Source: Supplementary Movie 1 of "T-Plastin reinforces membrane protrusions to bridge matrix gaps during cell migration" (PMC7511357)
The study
The authors print adhesive stripes separated by non-adhesive gaps on glass, add human endothelial cells, and film how the cells behave on gaps of different widths. They also study the role of an actin-bundling protein, T-Plastin, in cell protrusion and migration.

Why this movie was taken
It is part of the first description of unmodified (not T-Plastin-depleted) cells on these patterns, here with the 4 µm gap width. The cells are immortalised human umbilical vein endothelial cells (HUVEC), added as a suspension. Yellow is F-tractin-mCitrine, a reporter of filamentous actin. Magenta is fluorescently labelled fibronectin, the adhesive protein, in stripes 2 µm wide and 20 µm long. The dark spaces between and around the stripes are coated with PLL-PEG, to which cells cannot adhere. Single panel, both colours overlaid; probably spinning-disc confocal. One frame every 30 s; the printed clock (min:s) runs from 00:00 to 249:30. Scale bar 10 µm.

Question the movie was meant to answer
What do the cell edge and its actin do when a cell meets adhesive stripes separated by 4 µm gaps, and how does the area covered by the cell change over time, if at all?

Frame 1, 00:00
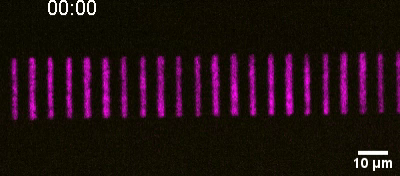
No endothelial cell has yet settled on the pattern: the frame shows no F-tractin signal above background, on the stripes or between them, so the adhesive surface is still unoccupied in this plane. A cell in suspension could still be above the focal plane.

The system is an endothelial cell meeting a broken-up matrix. HUVECs bind fibronectin through integrins, mainly α5β1 and αvβ3; bound integrins cluster, couple to actin through talin and vinculin, and signal through Rac to Arp2/3, whose branched actin pushes the membrane outward as a lamellipodium. New adhesions under that edge normally hold each advance, while myosin II pulls back on it. Here adhesion is possible only on the fibronectin stripes, which stand in a row as separate, sharply bounded islands at a repeat of about 6 µm. PLL-PEG denies integrins any ligand in the 4 µm between them, so an edge crossing a gap must support itself on its internal actin network until it touches the next stripe.

The experiment therefore asks whether protrusion can outreach adhesion, and whether a cell gains ground steadily, in steps, or not at all. Actin bundling, as by T-Plastin, could plausibly stiffen such an unsupported edge. This empty pattern is the baseline.

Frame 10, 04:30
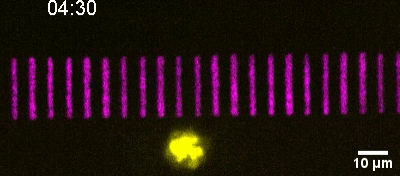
A rounded endothelial cell has settled into the imaged plane between 03:00 and 04:00, but it has landed on PLL-PEG just beyond the stripe ends and has not visibly engaged fibronectin. Its F-tractin signal is compact and lobed, about 12 µm across, with no flat lamellipodium, as expected of a suspended cell with a contractile cortex. The lobes rearrange completely within 30 s, which fits blebbing: myosin-driven pressure pushes membrane out where it detaches from the cortex, then actin reassembles beneath it and retracts the bulge. Ruffles could look similar, and saturated signal hides any cortical detail.

At 04:00 a lobe lies roughly 2 µm from the nearest stripes; by 04:30 the near edge is about 5 µm away and the whole body has shifted slightly outward. With no ligand beneath it, the cell is probably rolling or drifting. Restless lobes could bring integrins to fibronectin by chance, but contact is not yet seen.

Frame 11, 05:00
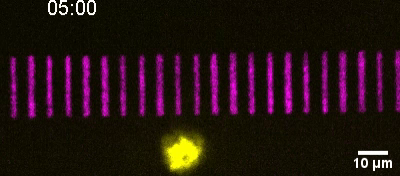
The endothelial cell is still unattached and keeps remodelling its cortex, with no progress toward fibronectin. Within 30 s the deep clefts between its lobes have disappeared and the F-tractin signal has become a compact, blunt-pointed star, still about as wide as before. This turnover again fits blebs or short ruffles growing and retracting faster than any of them could be anchored. A small F-tractin-poor spot near the side away from the stripes could be the space enclosed between merging lobes or the inside of a bleb with little actin; one plane cannot separate these.

The dense body now lies 6–7 µm from the stripe ends, only about 1 µm farther away than before, a small shift that fits a cell with nothing to hold on PLL-PEG. A broad, dim F-tractin haze extends toward the stripes, but it is diffuse and lacks a sharp edge, so it is more likely the rounded cell above the focal plane than a lamellipodium. It also stops short of the fibronectin.

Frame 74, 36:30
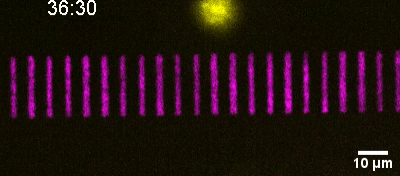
Neither of two rounded endothelial cells gains a foothold over these 31 minutes. The first keeps remodelling its F-tractin-rich lobes while it wanders: half out of view from about 06:00, it slides more than 20 µm along the row by 26:00, drifts partly back, and has left the field by 33:00. This supports the earlier reading that PLL-PEG gives its integrins nothing to hold.

A second cell has appeared beyond the opposite stripe ends by 06:00. Its dim, soft-edged F-tractin signal suggests that it hovers above the focal plane, although lower reporter expression could contribute. It comes within about 1 µm of the fibronectin at 26:00, then retreats to roughly 7 µm without flattening or extending a lamellipodium. Any brief touch, if it happened, did not mature into lasting adhesion.

Between 06:00 and 15:00 both cells drift the same way along the row, by about 19 and 12 µm. Two unconnected cells moving together suggest that a shared current in the medium carries them, with cortical shape changes adding independent jitter over shorter times. The stripes remain unoccupied, so gap crossing has not yet been tested.

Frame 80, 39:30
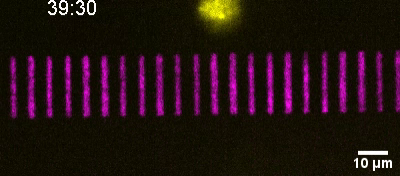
The remaining endothelial cell is still unattached, and these three minutes bring it no closer to fibronectin. Its body jitters by a few micrometres, first sideways, then outward to about 10 µm from the stripe ends at 38:30, and back to roughly 8 µm by 39:30. This reversible motion suits a rounded cell nudged by liquid or by its own shape changes, with no integrin anchorage to hold it.

By 39:00 and 39:30 the F-tractin signal has become patchier, with a dense spot and a crisper margin on one flank, while the side facing the stripes stays diffuse. Part of the actin cortex has probably rotated or sunk nearer the focal plane, although local actin assembly in a bleb or ruffle could look similar. That supports the earlier view that this cell was hovering, but it is not evidence of spreading: no thin lamellipodium reaches toward the stripes, and part of the cell lies outside the field.

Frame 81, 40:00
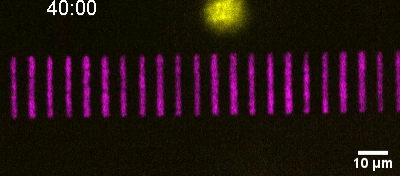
The endothelial cell remains unattached: in 30 s its whole body shifts about 2 µm along the row and roughly 1 µm toward the fibronectin, leaving its diffuse near edge about 7 µm from the stripe ends. Both flanks move together, so this is displacement of a rounded cell rather than extension of a leading edge, and it is no larger than the earlier back-and-forth jitter.

The dense F-tractin spot and crisper flank seen at 39:30 have given way to a smoother, rounder, soft-edged signal. That patch was therefore not a stable actin structure anchored to the glass. The cell probably rolled or lifted slightly, taking that piece of cortex out of focus, though a bleb or ruffle whose actin disassembled would look the same. Without integrin engagement, nothing would hold actin assembly at one site on the cortex; no lamellipodium is visible, and the stripes remain empty.

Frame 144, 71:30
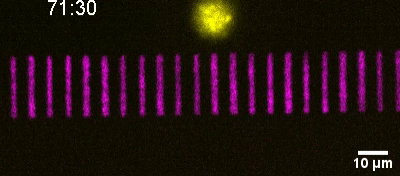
The endothelial cell spends another half hour rounded and unattached beside the fibronectin. Its body wanders within a range of about 5 µm along the row, back and forth, and its diffuse near edge fluctuates between roughly 8 µm from the stripe ends, at 52:00, and 2–3 µm. It comes closest at 58:00 and again at 64:00–66:00, then sits about 4 µm away at 71:30. The whole body makes these shifts, so the net approach of about 2 µm is displacement rather than protrusion.

The F-tractin signal is now more mottled, with short lobes and bright spots on different flanks at 56:00, 66:00 and 71:30. The cell has probably settled nearer the focal plane, where its cortex remodels by small blebs or ruffles; rotation could contribute. Its confinement, compared with the first cell's wandering, may reflect weak, nonspecific contact with the PLL-PEG or simply calmer liquid. Persistent mobility and the lack of flattening argue against integrin-based adhesion. The cell remains about 14 µm wide, and the stripes remain empty.

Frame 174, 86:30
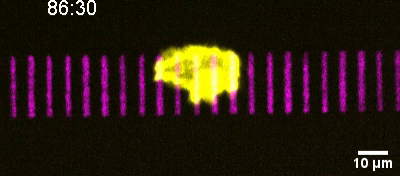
The endothelial cell has finally engaged fibronectin, and within about five minutes it switches from drifting to spreading across gaps. It is still rounded and off the pattern at 79:00; a small lobe reaches almost to the stripe ends at 79:30 but is withdrawn by 80:00. At 81:30 another F-tractin-rich protrusion touches one stripe end, probably letting integrins bind. By 83:30 the body has moved onto the ends of two stripes, presumably drawn in by adhesion and actomyosin traction, and at 84:00 a thin process reaches a third.

By 86:30 the cell bridges five stripes: it has gained two on one side and one on the other, and its area has grown about two-and-a-half-fold since 84:00. Reaching the farther stripe required 5–6 µm/min, consistent with rapid actin polymerization, probably Arp2/3-driven. Both flanks now end on fibronectin, and short tongues follow stripes lengthwise, with the edge indented between them, suggesting that adhesion stabilises each advance.

F-tractin-poor patches inside may be thinner or actin-poor regions. So 4 µm gaps are crossable; whether area rises in steps is unresolved at this sampling.

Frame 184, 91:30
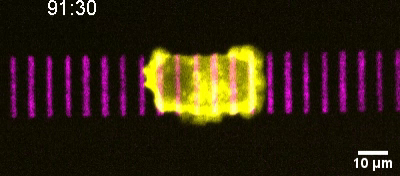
The endothelial cell gains ground both by crossing gaps and by filling the stripes it already holds, nearly doubling its area in five minutes. One flank sends a ragged, F-tractin-rich protrusion across bare PLL-PEG, touches a sixth stripe by 87:30–88:00, and by 89:00 has spread along it into a straight edge. That edge advances little until 90:30, then probes the next gap by 91:30. The opposite flank stays on its outer stripe until 89:00, bulges out, and reaches a seventh stripe with a broad tip at 91:00; by 91:30 that tip has drawn back until it barely touches. This advance-and-hold pattern suggests that new integrin adhesions stabilise each crossing before the next, and that a fresh contact can still slip, though area also rises between crossings as the far edge extends to the stripe ends.

F-tractin now concentrates in a rim around a growing, dimmer interior, as expected when a flattening cell polymerises actin mainly at its edge. Beyond the stripe ends, a spike and faint aprons come and go, consistent with protrusion that finds no ligand.

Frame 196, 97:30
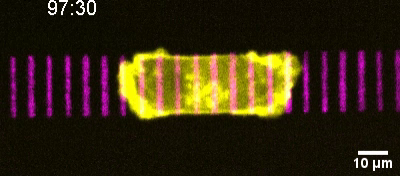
The endothelial cell now advances by a repeating cycle at both flanks: it reaches across a gap, grips fibronectin, then widens along that stripe before launching again. One flank re-extends over the stripe it barely held at 91:30, fills it by 95:00, and pushes a broad, F-tractin-dim apron onto the next at 96:00; the apron's edge turns F-tractin-rich within a minute and covers over half of that stripe by 97:30. The other flank touches new stripes at 92:00, with a narrow tongue, and at 96:00. Each cycle takes 4–5 min; the crossing itself takes about 1 min.

Adhesion appears to act as a ratchet: on the second flank, the broad apron of 91:30 collapses back to its stripe by 92:00, except where a tongue has reached fibronectin. New integrin adhesions there probably resist retrograde flow and promote local Rac–Arp2/3 assembly.

The cell now spans ten stripes, with area up by roughly two-fifths. Aprons beyond the stripe ends mostly retract, leaving thin, straight sides that are probably under actomyosin tension, while dense F-tractin stays at the advancing flanks.

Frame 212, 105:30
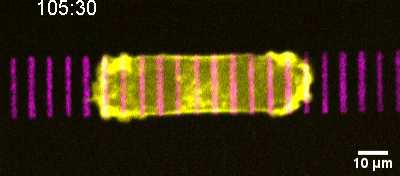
The endothelial cell repeats its reach, grip and fill cycle once at each flank, but here the two flanks keep separate time. One fills its stripe by 100:00, sends two F-tractin-rich tongues to the next by 101:30, widens from those footholds, and covers that stripe by 104:00; a faint tip is already probing the next at 105:30. The other fills its stripe by 99:00, then stalls for about four minutes while shallow aprons bulge into the gap without holding fibronectin. Only by 104:00 does a narrow tongue touch, and by 105:30 it has widened along most of that stripe. Touch-to-touch time here was about 5.5 min at one flank and 8 min at the other, so the 4–5 min cycle was not a fixed clock; probably each gap waits for a protrusion that happens to reach far enough.

Dense F-tractin moves outward with each advance and thins over stripes left behind, suggesting that protrusive actin turns over once an edge is anchored. The cell now touches twelve stripes, with area up by roughly a fifth.

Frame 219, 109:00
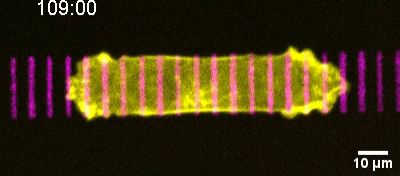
Both flanks of the endothelial cell now ratchet faster, each gaining two stripes in 3.5 min. One flank touches fresh fibronectin at 106:00 and again by 108:30; the other does so by 107:00 and 108:30. These 1.5–2.5 min intervals confirm that no fixed timer paces the crossings. Launching also need not wait for a full stripe, as the earlier cycle implied: a narrow tongue leaves each flank while its outermost stripe is still partly uncovered.

On the second flank, a broad apron at 106:00 halts in mid-gap and largely collapses onto its stripe within 30 s, leaving dense F-tractin there. A renewed, wider advance then reaches fibronectin by 107:00. Failed protrusions are probably swept back by retrograde flow and myosin, whereas a small adhesive contact suffices to retain ground: the tip at 108:30 persists at 109:00 as the membrane behind it broadens into a web with a dense actin edge.

The cell touches sixteen stripes, with area up about a fifth.

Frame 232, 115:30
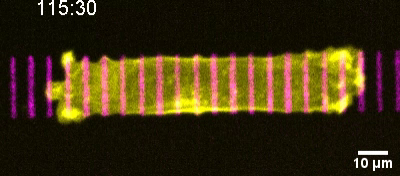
The endothelial cell gains one stripe at each flank, and this interval separates holding a foothold from widening it. On one flank, the web behind the tip narrows by 111:00 to a short F-tractin-dense tongue as its edge falls back toward the previous stripe, yet the tip keeps its grip; by 112:00 a broad advance covers most of the new stripe. The sequence then begins again: a tip touches the next stripe by 113:30, the membrane beside it withdraws by 114:30, and a narrow bridge remains at 115:30. Integrin adhesions at the tip probably resist the retraction that clears unsupported membrane.

The other flank fills its stripe by 111:00, pauses, then touches the next by 113:30. By 114:30 a dense, inward-curved actin edge links that foothold to the previous stripe, probably under myosin tension; by 115:30 the contact has widened to about half the stripe.

The cell touches eighteen stripes, with area up by roughly a tenth. Its long sides stay near the stripe ends, so growth remains along the row.

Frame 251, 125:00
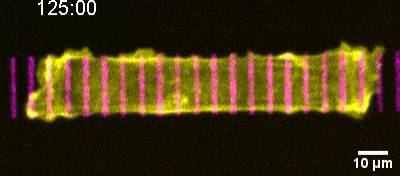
The endothelial cell slows to one new stripe at each flank in 9.5 min. On one flank, the narrow bridge of 115:30 grows along its stripe, reaches one stripe end by 118:30 and covers the whole stripe by 122:00. A tip already deep in the next gap touches fibronectin by 123:00, and the contact widens to about 40% of that stripe by 125:00. F-tractin is dense along the anchored edge behind it, suggesting renewed actin assembly or compression there.

The other flank fills its stripe by 118:30, bulges without contact at 120:00, and touches the next by 121:00. This foothold covers over half the stripe at 123:30, but by 125:00 it dims and the edge turns ragged, with clear contact mainly near one stripe end. Early adhesions there are probably too weak to resist retraction everywhere, so the ratchet can slip.

The cell touches twenty stripes, with area up about a sixth. A broad apron beyond the stripe ends at 118:30 is gone by 120:00, while a straight actin bundle persists along the opposite long side. Between 118:30 and 121:00 another F-tractin-bright object, probably part of a second cell, appears beside the row ahead of this flank and leaves without visibly touching the cell.

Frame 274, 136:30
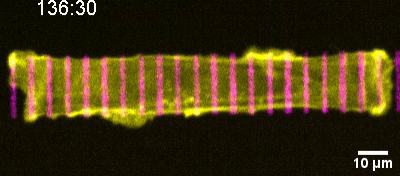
The endothelial cell makes only one net new stripe contact in 11.5 min, because footholds slip and must be rebuilt. The flank that was dimming at 125:00 has lost its contact near one stripe end by 129:00, then re-engages the same stripe from the opposite end and covers it by 131:00. By 136:30 its broad apron nearly reaches the next stripe but does not clearly touch it.

The other flank fills its stripe by 129:00, uncovers part of it by 131:00, yet launches from the corner still held. Its tongue touches new fibronectin by 132:30, and the contact spans just over half that stripe at 136:30, with F-tractin dense at the anchored corner and an inward-curved free edge, probably under tension. Adhesion is thus a leaky ratchet.

The cell touches twenty-one stripes, with area up roughly a tenth. From about 131:00 an F-tractin-rich ridge with small aprons moves steadily along one long side toward a flank at roughly 4 µm/min, passing about 40 µm of edge. Its continuous movement fits a lateral wave of actin assembly, probably Arp2/3-driven; so far, without fibronectin beyond the stripe ends, its aprons win no lasting ground.

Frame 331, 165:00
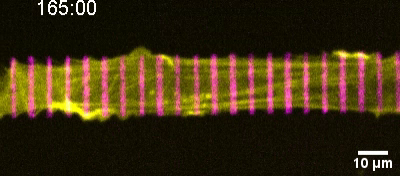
The endothelial cell keeps extending along the row until both flanks leave the field, so its total area can no longer be measured. Both flanks now gain from F-tractin-rich ridges that travel along the long sides. On one, the ridge that set out near 131:00 reaches the uncovered corner by about 142:00, as the cell comes to cover that stripe to both ends; this flank is out of view by 151:00. The other touches its next stripe by 137:30, then by 148:00 loses about half of the outermost stripes and the ends of several more, while still holding fibronectin on the opposite side. A second ridge, visible along the damaged side from about 146:00, moves outward at roughly 3 µm/min, re-covers the stripe ends in order and has restored the corner by 160:00. These are probably lateral waves of Arp2/3-driven assembly that rebuild adhesion where they meet bare fibronectin; beyond the stripe ends their aprons still collapse.

Lengthwise F-tractin bundles become clearer from about 140:00 and cross many gaps by 165:00, probably stress fibres anchored at fibronectin. Side edges bow inward and expose 1–3 µm of some stripe ends, consistent with rising contractility.

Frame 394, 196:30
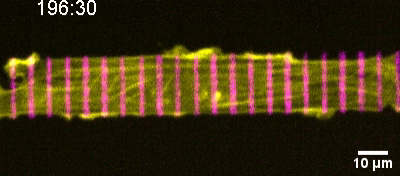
Growth along the row has given way to retraction and recovery at the endothelial cell's flanks. One flank loses a corner by 170:00, leaving thin threads that are probably retraction fibres on still-adhering stripes. It recovers by 181:00 and slips again by 191:00. The other flank, previously beyond the field, tapers into view at 181:00 and ends in two prongs at 186:00. It touches the next stripe by 191:00 and leaves the field again by 196:30.

Recovery again follows F-tractin-rich ridges that travel along the long sides, mostly from mid-cell toward the flanks, at roughly 2–4 µm/min. By 175:30, and again by 196:30, a ridge has reached the lost corner and bridges stripe ends; the first time, a dimmer sheet then fills in behind. Their unbroken paths support lateral waves, probably of Arp2/3-driven assembly, over separate bursts. In other cells, moving F-actin waves on the ventral surface are followed by integrin engagement with the matrix (PMC3206032); whether these edge ridges work that way is not known.

Lengthwise bundles persist, so contractility probably opposes this protrusion.

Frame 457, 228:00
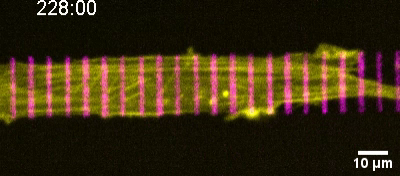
Retraction outpaces repair at one flank of the endothelial cell, while the other stays broad. The missing corner at the broad flank is refilled by 202:00. At the failing flank, one side tapers at 202:00, then an F-tractin-rich ridge arrives along that long side at about 2–2.5 µm/min and rebuilds it by 207:00–212:00. Other ridges move toward the opposite flank at about 3 µm/min, again as continuous lateral waves, probably Arp2/3-driven.

The opposite corner of the failing flank, exposed from 207:00, does not recover. A ridge sets out along its side near 209:00 but fades by about 215:30, well short of the corner, and a small F-tractin-dense foothold on one stripe end at 223:00 is gone by 228:00. The flank then collapses into a tail about 4–5 µm wide crossing the last visible stripes, and the area still in view falls by about a tenth, although new ridges are already approaching along both sides. Lengthwise bundles run into this tail, so myosin tension probably narrows it while fibronectin adhesion farther out holds its end. Whether the cell is still spread beyond the field is unknown.

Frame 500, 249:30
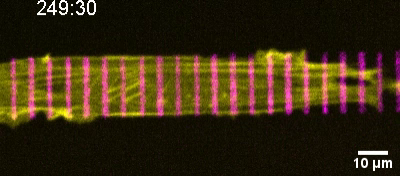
The endothelial cell rebuilds its failing flank, then starts losing it again, so the collapse at 228:00 was reversible. An F-tractin-rich ridge reaches one corner by 231:30, and by 235:00 a broad sheet has absorbed the tail. A second ridge tracks along the other side at about 2 µm/min for roughly 40 µm, re-covering the lost stripes and reaching the outermost corner by 246:00. Where the ridge at 209:00–215:30 faded short of this corner, this one arrives, which strengthens the link between a travelling wave of actin assembly, probably Arp2/3-driven, and repair.

The rebuilt flank stays fragile. A cleft visible at 239:00 becomes an F-tractin-free opening between two arms, either bare pattern or very thin membrane. By 249:30 the edges bow inward and only a narrow link extends outward, probably under myosin tension, while another ridge forms on one side. The opposite flank also loses and regains a corner.

The cell thus crosses 4 µm gaps readily; its early growth, pulsed but nearly continuous, gives way to fluctuating gain and loss, though total late area remains unmeasured.

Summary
The endothelial cell gains ground through a leaky adhesive ratchet: actin pushes the edge across non-adhesive PLL-PEG, fibronectin contact holds it, and unsupported membrane falls back. Integrins, Arp2/3 and myosin are the probable agents, but none is labelled. Rounded cells failed to attach until one touched a stripe at 81:30. It bridged five stripes by 86:30, ten by 97:30 and twenty-one by 136:30. At each flank, a narrow tongue or a broad apron crossed a gap, gripped fibronectin and widened along the stripe. Contacts at a flank came 1.5–8 min apart until 109:00 and up to 10 min or more later, so no fixed clock set the pace, and footholds sometimes slipped. Protrusions beyond the stripe ends won no lasting ground, so the cell grew along the row.

From about 131:00 F-tractin-rich ridges travelled along the long sides, and from about 140:00 lengthwise actin bundles became clearer. The flanks then alternated between retraction and recovery. One collapsed to a narrow tail at 228:00, was rebuilt by 235:00–246:00, and was thinning again at 249:30.

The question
The movie answers the edge question clearly and the area question for the first 50 minutes of spreading. The edge crosses 4 µm gaps with F-tractin dense behind or along it. It lingers over the first half of a gap, just past the stripe it holds, and is seldom found in the last part. Contact with the next stripe usually stabilises it; without contact it tends to retract (91:30–97:30, 106:00–109:00).

Area rises about fourteen-fold, from roughly 180 µm² at 84:00 to 2,600 µm² at 136:30. Growth slows from nearly 90 µm²/min before 92:00 to about 13 µm²/min after 125:00. It comes in pulses that coincide with new stripe contacts (near 85:00, 91:00, 96:00 and 105:00–109:00), but before 125:00 near-pauses last only 1–2 min, so it is pulsed rather than cleanly stepwise. In the companion movie with 8 µm gaps, area shows longer pauses. Narrow gaps, two flanks and gradual stripe filling probably blur the steps here. After about 137:00 the cell exceeds the field and its total area is unknown. This is one cell on one gap width.

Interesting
1. F-tractin-rich ridges travel along the long sides at about 2–4 µm/min, mostly from mid-cell toward the flanks, and reach failing corners before recovery (146:00–160:00, 202:00–212:00, 228:00–246:00). One that faded by 215:30 short of a corner left it unrepaired. They may be lateral actin waves that restore lost adhesion; in other cells, ventral F-actin waves are followed by integrin engagement (PMC3206032). I am confident of the movement, less of its role. Test: faster imaging with Arp2/3 and integrin markers, and local Rac or Arp2/3 inhibition ahead of a ridge.

2. Lengthwise bundles become clearer as growth slows, just before the first large corner loss near 146:00. Rising myosin tension could drive the change, but the bundles could equally result from elongation. Confidence is moderate to low. Test: image myosin and paxillin, then add a ROCK inhibitor or photostable blebbistatin before 140 min.

3. Contacts at the two flanks often fell within about a minute of each other (91:00 and 92:00, 96:00, 108:30), and both flanks sped up at 105:30–109:00 and slowed by 125:00. A shared limit, such as membrane tension or available actin, may set overall pace. Confidence is low: the coincidence barely exceeds chance, and the flanks' moment-to-moment growth rates are not clearly correlated. Test: correlate flanks across many cells, measure membrane tension, and block one flank optogenetically.

